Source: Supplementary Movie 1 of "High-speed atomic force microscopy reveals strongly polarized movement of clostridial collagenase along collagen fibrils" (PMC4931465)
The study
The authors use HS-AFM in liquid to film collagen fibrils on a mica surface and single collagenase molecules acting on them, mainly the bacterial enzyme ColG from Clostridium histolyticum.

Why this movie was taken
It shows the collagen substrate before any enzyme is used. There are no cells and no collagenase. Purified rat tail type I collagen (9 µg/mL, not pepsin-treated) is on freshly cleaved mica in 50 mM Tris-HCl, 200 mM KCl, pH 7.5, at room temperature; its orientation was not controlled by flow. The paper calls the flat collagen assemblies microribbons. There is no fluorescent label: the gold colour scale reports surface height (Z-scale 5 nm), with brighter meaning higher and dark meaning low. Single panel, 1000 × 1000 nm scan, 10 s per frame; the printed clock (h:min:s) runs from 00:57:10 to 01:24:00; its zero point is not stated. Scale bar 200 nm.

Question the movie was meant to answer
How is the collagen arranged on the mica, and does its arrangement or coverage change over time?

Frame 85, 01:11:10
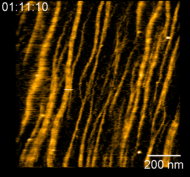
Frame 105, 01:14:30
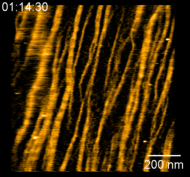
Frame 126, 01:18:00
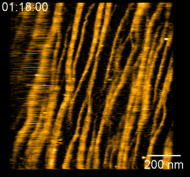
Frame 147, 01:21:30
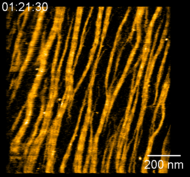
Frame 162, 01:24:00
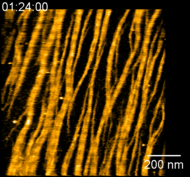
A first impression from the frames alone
A tall particle seems to shuttle back and forth along the collagen axis while other particles stay fixed. In the sampled frames the upper-right, right-middle and left particles keep nearly constant positions from about frame 93. The lower-right particle shifts by roughly 100 nm or more along the ribbon direction: further down in frames 125-143 than in frames 93-120, then back up by frame 157. Its sideways shift matches the tilt of the ribbons. Drift would move all particles together, so this differential motion suggests one-dimensional sliding along a ribbon edge or groove. The reversal argues against simple one-way sweeping by the tip. Whether it is one particle throughout, and whether it is collagen or contaminant, is inference. If real, bare collagen could guide particles along tracks without enzyme, which would be an important control for reading collagenase movement.

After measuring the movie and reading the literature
Stray particle wanders along gap between collagen ribbons
With no enzyme present, one small tall particle wanders back and forth over about 200 nanometres, mostly in line with the collagen and later in a gap between two ribbons, which looks like a slow random walk, but whether the ribbons steer it is untested and most other moving spots did not do the same.

What could not be tested comes first: the file has no force series, no retrace and no enzyme-free sister movie, and the account concerns one particle.

The motion itself is real. One tall particle can be followed in 160 of 162 frames, usually as the only candidate in its channel. It covers about 194 nm along the ribbons in frames 86-162 and made earlier reversals. Fixed particles and the surrounding collagen move only a few nanometres per frame and do not follow its along-slow-axis steps. Drift does not explain it.

The shuttling looks like a random walk. Steps show no positive persistence at one frame, and the excursion is ordinary for randomly signed steps, although late displacement grows slightly faster than linearly. After noise correction, D is about 13 nm2/s along the collagen and about 1 across in frames 56-161. In those later frames the particle lies over the dark valley between two ribbons 82-97% of the time, against 45-49% for random sideways positions. It is therefore mostly beside ribbons, not on top of them, though in frames 113-162 it is close enough to the right edge for contact to be possible.

I first thought the ribbons had turned a free walk into a confined one. The check went against that. Frames 11-55 were already anisotropic (D 6.3 along, 0.6 across), before the particle was preferentially in a valley. Sideways steps did not shrink as ribbons grew; lengthwise steps became larger. Only 2 of 7 other mobile tracks were biased along the axis. Confinement by ribbons remains plausible for the late frames, but a fibril end or edge, the mica lattice or the AFM tip could give the same bias.

The authors knew of such particles. Their supplement says globules occur without enzyme, suggests contamination or misfolded collagen, and uses slow diffusion to distinguish them from collagenase; an MSD is plotted and D on mica is 8.08 nm2/s in TKC. The particle here, in TK, is of the same order and well below ColG on collagen (66-88). One-dimensional collagenase diffusion without catalysis is also published, for bound enzyme. In the text and figures opened I found no split of globule motion along and across ribbons.

So this is a genuine movement of a known kind of particle. What is left as new is small: one enzyme-free globule moving mainly along the collagen axis. Tracking many globules while ribbons close in, at several tapping amplitudes and with trace against retrace, would decide the cause.

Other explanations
1. Guidance by a fibril end or ribbon edge (the first reader's sliding): about 15%. For: it rests near a fibril end in early frames, when it is already anisotropic; the right edge is on average 13 nm away in frames 113-123 and 21 nm in 124-162, so contact is possible. Against: over frames 96-162 mean edge distances are 28 (left) and 24 nm (right), and it moves between sides.
2. Tip-assisted hopping: about 15%. For: tapping AFM, weakly held tall particle. Against: motion mainly along the slow axis rather than the fast x axis, no net direction, fixed neighbours. Not excluded.
3. Anisotropic diffusion along the mica lattice, which also orients collagen: about 15% as cause of the axis bias (it overlaps the best reading). For: anisotropy in frames 11-55, before the walls. Against: most other mobile tracks are not axis-biased, though many lie on ribbons.
4. Drift, stretch or particle swapping: under 3%.

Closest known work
Nearest: PMC4931465 (source, opened with supplement): enzyme-free globules diffusing slowly on mica. Left as new: one such particle in TK buffer whose motion is mainly along the collagen axis and, late on, within a gap.
PMC3164694 (opened): MT1-MMP makes 1D diffusion along fibrils, unbiased when inactive; same geometry, but a bound enzyme with D about 1e-8 cm2/s, vastly faster.
PMC8477367 (opened): microribbon growth on mica directed partly by the mica lattice; passages read track no mobile particle.
Six searches (titles and abstracts) found no closer match.

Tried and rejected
Rejected: drift and scan distortion; different particles taking turns; a significant directed run. Withdrawn after check: the claim that motion was isotropic until ribbons fenced it in. Frames 11-55 were already anisotropic, and perpendicular steps did not shrink later. Repeat in other particles: 2 of 7 mobile tracks only; several are on streaky left ribbons and may be linking errors. Movies 2 and 3: too full of enzyme. Ribbon spots near (149,149) after frame 139 were excluded.

